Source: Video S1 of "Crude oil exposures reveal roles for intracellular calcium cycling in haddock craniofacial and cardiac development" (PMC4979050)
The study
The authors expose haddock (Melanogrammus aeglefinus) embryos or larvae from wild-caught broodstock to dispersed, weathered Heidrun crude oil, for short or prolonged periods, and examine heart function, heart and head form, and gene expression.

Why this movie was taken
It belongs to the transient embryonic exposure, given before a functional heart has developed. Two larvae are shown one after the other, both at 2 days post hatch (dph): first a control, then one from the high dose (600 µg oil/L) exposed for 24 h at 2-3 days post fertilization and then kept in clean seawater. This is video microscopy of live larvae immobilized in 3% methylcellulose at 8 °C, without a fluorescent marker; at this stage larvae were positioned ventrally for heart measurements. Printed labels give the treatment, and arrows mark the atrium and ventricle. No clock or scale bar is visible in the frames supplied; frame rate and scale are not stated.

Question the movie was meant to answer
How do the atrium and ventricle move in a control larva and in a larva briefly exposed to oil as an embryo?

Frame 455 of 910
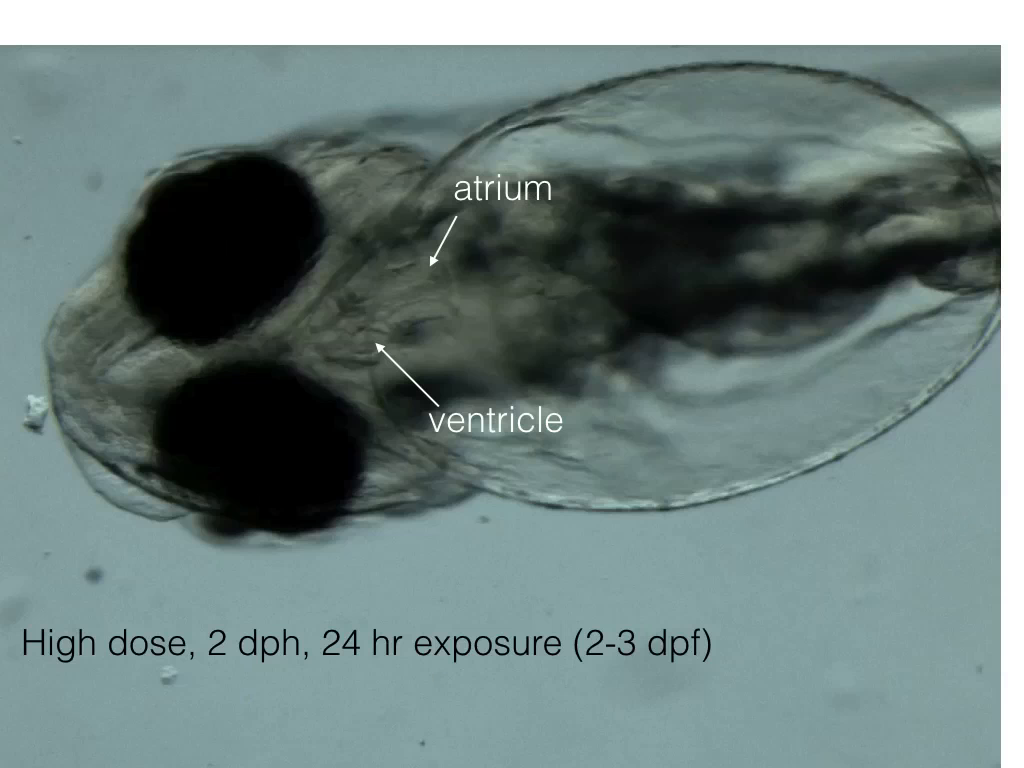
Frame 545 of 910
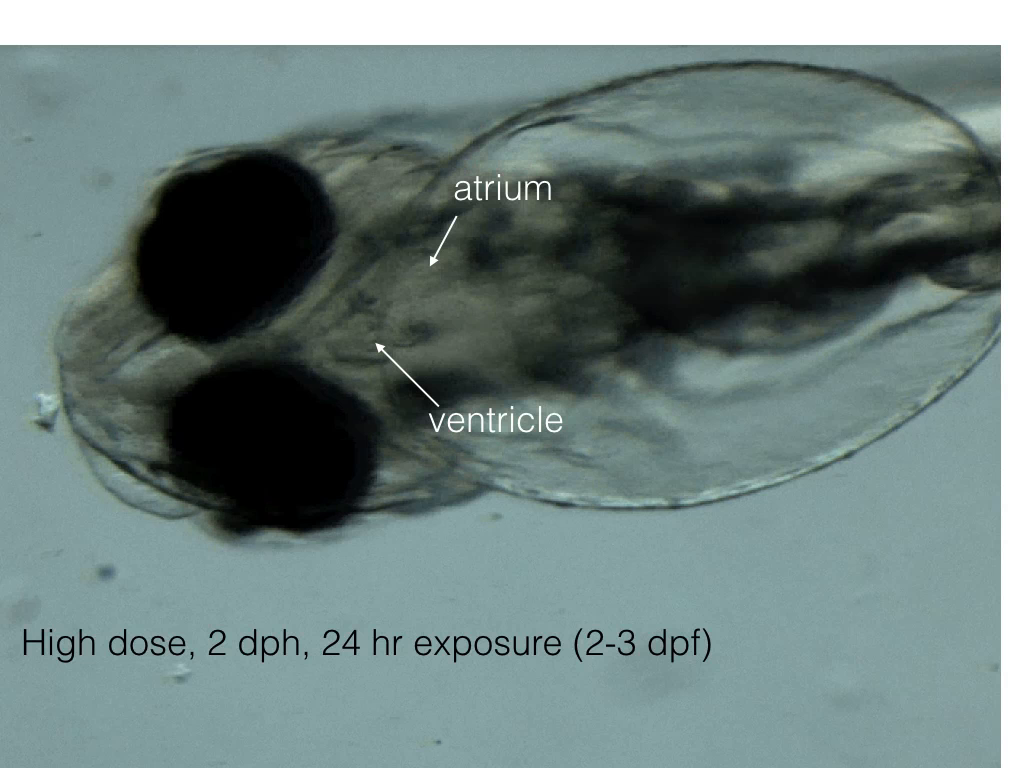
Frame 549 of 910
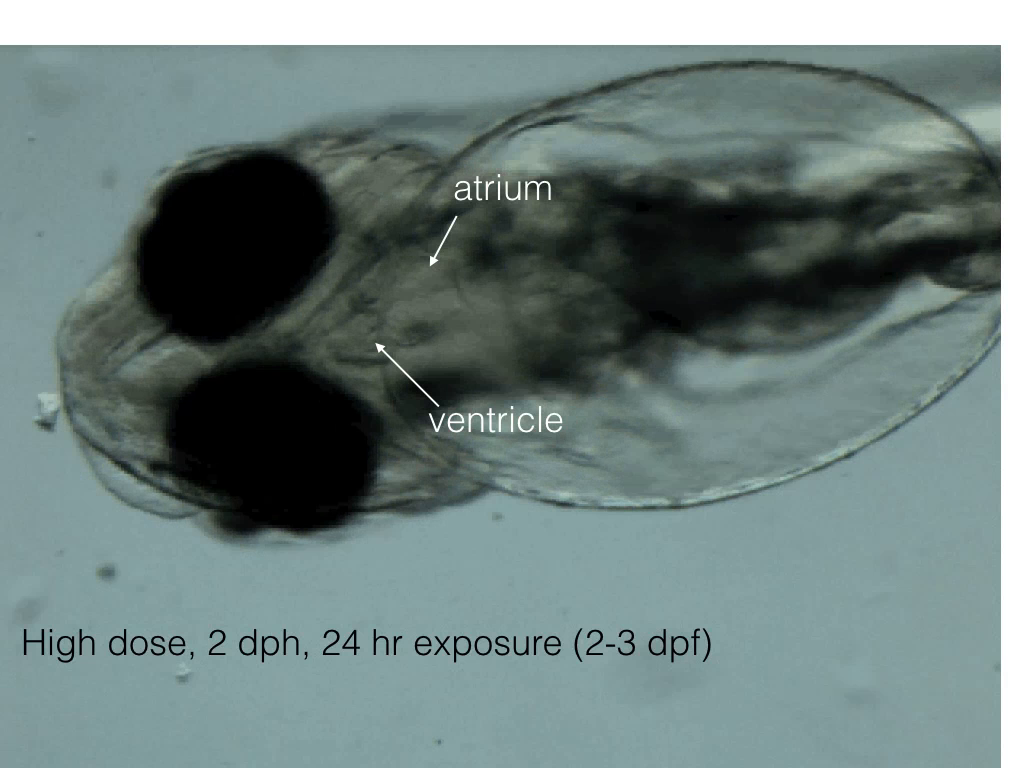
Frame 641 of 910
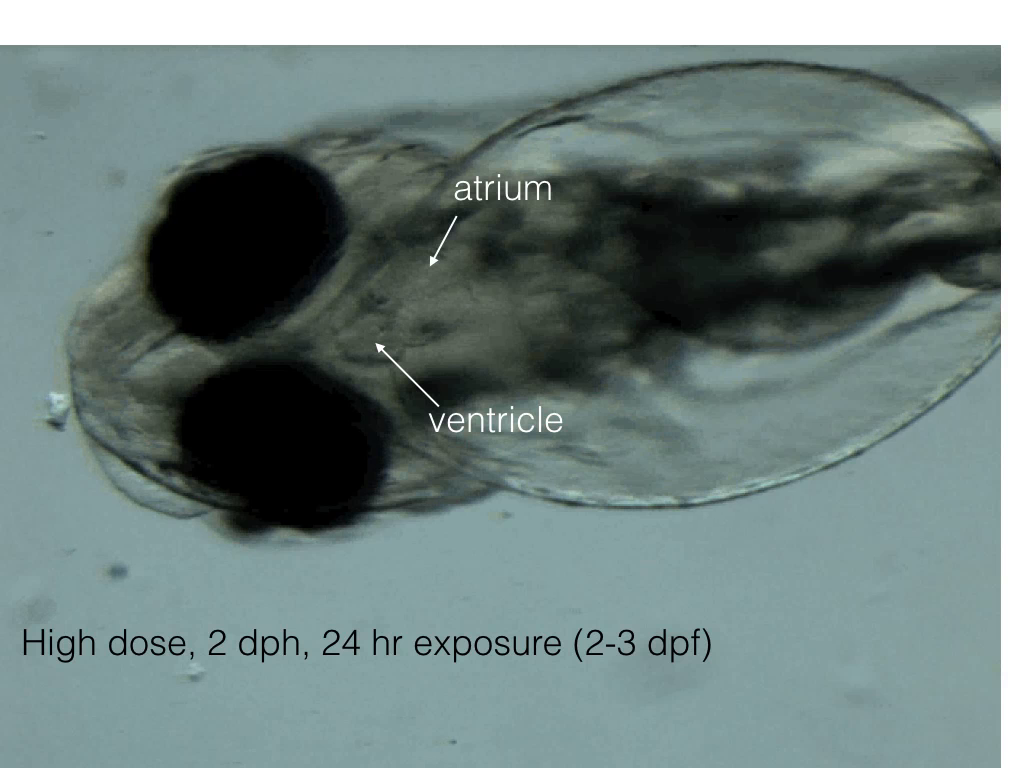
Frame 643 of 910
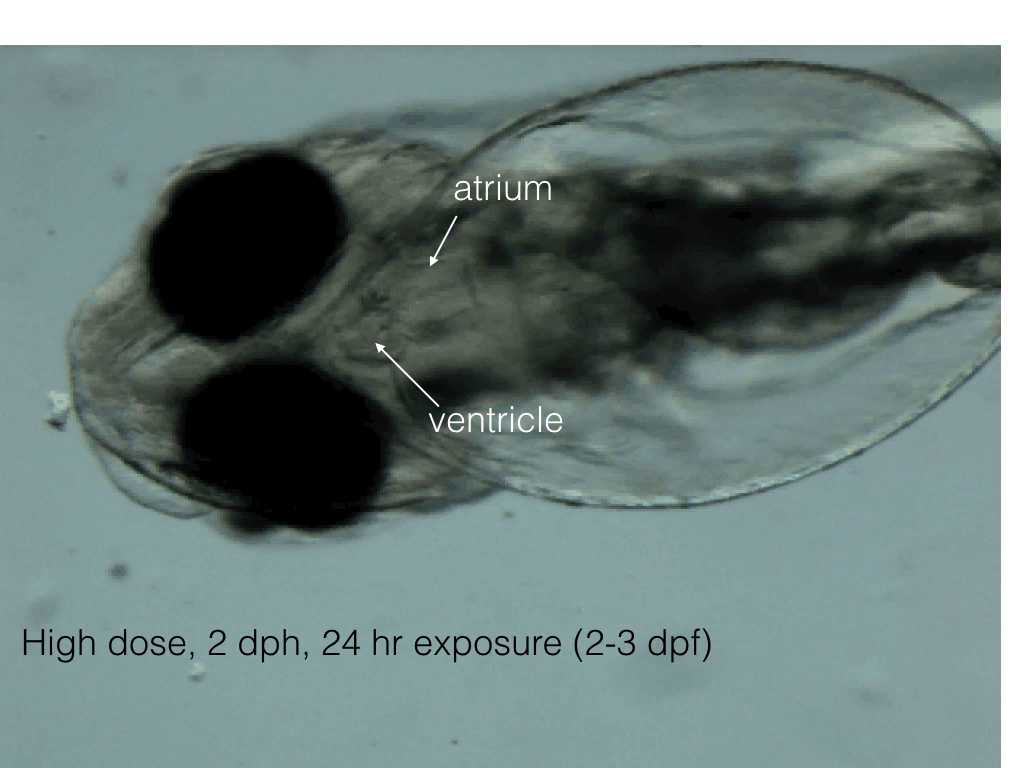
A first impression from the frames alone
The silent ventricle stays collapsed instead of being stretched by the beating atrium. Seen: the junctional wall arches about every 31 frames in roughly 15 atrial beats, while the ventricle keeps small, crumpled contours and never becomes the rounded chamber the control reaches on each beat. Established: a relaxed, compliant chamber with an open inlet tends to distend when the chamber upstream pushes blood into it. Inference: electrical block alone would more likely leave a soft, filled ventricle. Failure to fill points also to a stiff or persistently contracted wall, a very small lumen, a closed inlet, or an atrium that mainly pushes blood backward. This narrows the cause further than calling the ventricle silent does. Projection and low contrast limit the view of its volume.

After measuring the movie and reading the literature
Oil-exposed fish ventricle barely moves; collapse not shown
In one haddock larva briefly exposed to oil as an embryo, the atrium keeps beating while about five-sixths of the ventricle's outline shows no beat-locked change, but this single low-contrast view does not show whether the ventricle is collapsed, stiff or simply not filling.

What cannot be tested comes first. Collapse, stiffness or a closed inlet need a view of the lumen, wall, blood flow or pressure. This ventral, low-contrast clip of one larva gives none of them.

What is seen is a silent ventricle, as the authors named it. The atrial wall of the oil larva moves in 11 of 11 usable beats, by about 4.6 px. The middle of the ventricle's lower wall moves in 0 of 5 at one position and 0 of 3 at another; the arrow hides the other beats. The control ventricle moves in 13 of 13. Across the whole chamber, 15% of pixels change with the beat in the oil larva, 78% in the control, and almost none in tissue away from the heart.

The 15% counts against a wholly still ventricle. One front spot moves in 12 of 12 usable beats, by 1.8 px. It moves inward while the atrium is drawn in, together with a pigment cell beside the heart. That phase suits a tug from the atrium and not filling, but a weak contraction is not excluded. The front tip and rear border give scattered values and stay undecided.

The 'small, crumpled' reading is not supported. Relative to eye length the chamber is 0.30 long; the control is 0.25-0.35, depending on where its limits are drawn. These are eye estimates, and height is unresolved, so a small lumen is not excluded.

The inference that a relaxed chamber must be stretched is weak. A ventricle that never ejects can rest at a steady volume while the atrial stroke runs backward. This too is untested. In Movie S2 a partly blocked ventricle is plump between contractions, but it still ejects, is a week older and is seen from the side. It shows that a filled haddock ventricle can be recognised, not that the S1 wall is stiff.

The source paper reports silent ventricles in 20% of this group with this movie, says that such ventricles in transient and low-dose groups looked more normally developed, and already compares its phenotypes with the collapsed silent ventricle of zebrafish kcnh2 mutants. kcnh2 message was not reduced in silent ventricles of normal form in the continuous exposure. The nearest other paper I opened reports small silent ventricles after continuous exposure. Neither tests filling in the passages read.

The silence is real and published. Collapse is unproven, and the cause cannot be narrowed from this movie. What is left as new is a local beat-locked movement in one larva.

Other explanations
(1) Underdeveloped ventricle with little lumen. For: reduced area and length in continuous exposure, small silent ventricles in eLife 2017. Against: eye-scaled length here overlaps the control, though height is unknown. About 0.2. (2) Collapsed, persistently depolarised or contracted ventricle, as the authors' zebrafish kcnh2 analogy. For: little filling; cited by the authors. Against: kcnh2 mRNA was normal in silent ventricles of normal form in the continuous exposure; no shrunken contour measured. Untested: voltage, calcium, wall tone. About 0.1. (3) Inlet fault or backward atrial stroke as the sole cause. For: arch moves beside a mostly still chamber. Untested: flow. About 0.05. (4) Real filling or weak contraction hidden by the optical axis, arrow or rear border. For: 15% beat-locked pixels, 12 of 12 beats at x48. Against: the phase at x48 is opposite to filling and shared by a neighbouring pigment cell; this does not exclude weak late contraction. About 0.1.

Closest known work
Nearest: PMC4979050 (source, passages opened): same movie and phenotype, and the kcnh2 'collapsed silent ventricle' analogy. Left as new: only the per-beat wall measurement in one larva and the beat-locked tug at one front spot; no new mechanism. PMC5302885 (eLife 2017, passages opened): continuous exposure, 54% un-looped hearts with small, silent ventricles at hatch; no filling test in the passages read. PMC5497984 (passages opened): haddock and cod, silent ventricle scored together with very underdeveloped ones. PMC4414579 (passages opened): no silent-ventricle hit. PMC4161048, PMC7785991, PMC4293673: search results only. The zebrafish kcnh2 paper (reference 32) was not found in my searches and not opened.

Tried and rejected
Raw difference and deviation maps were dominated by drift and the arrow. Unmasked phase averages were smeared and replaced by masked medians. One script failed and was rerun. The earlier mid-wall value of 0.2 px used frames with partly masked lines; it was redone with only fully visible lines, which cut usable beats to 5 at x62. The control's per-beat phase window was chosen from the same data, so its 13 of 13 is a sensitivity check and not an independent test. The ellipses in a check were placed by hand, and the atrial box covers only part of the atrium. First S2 registration was swamped by drift. Fractional shortening was not computed because the opposite wall cannot be tracked.

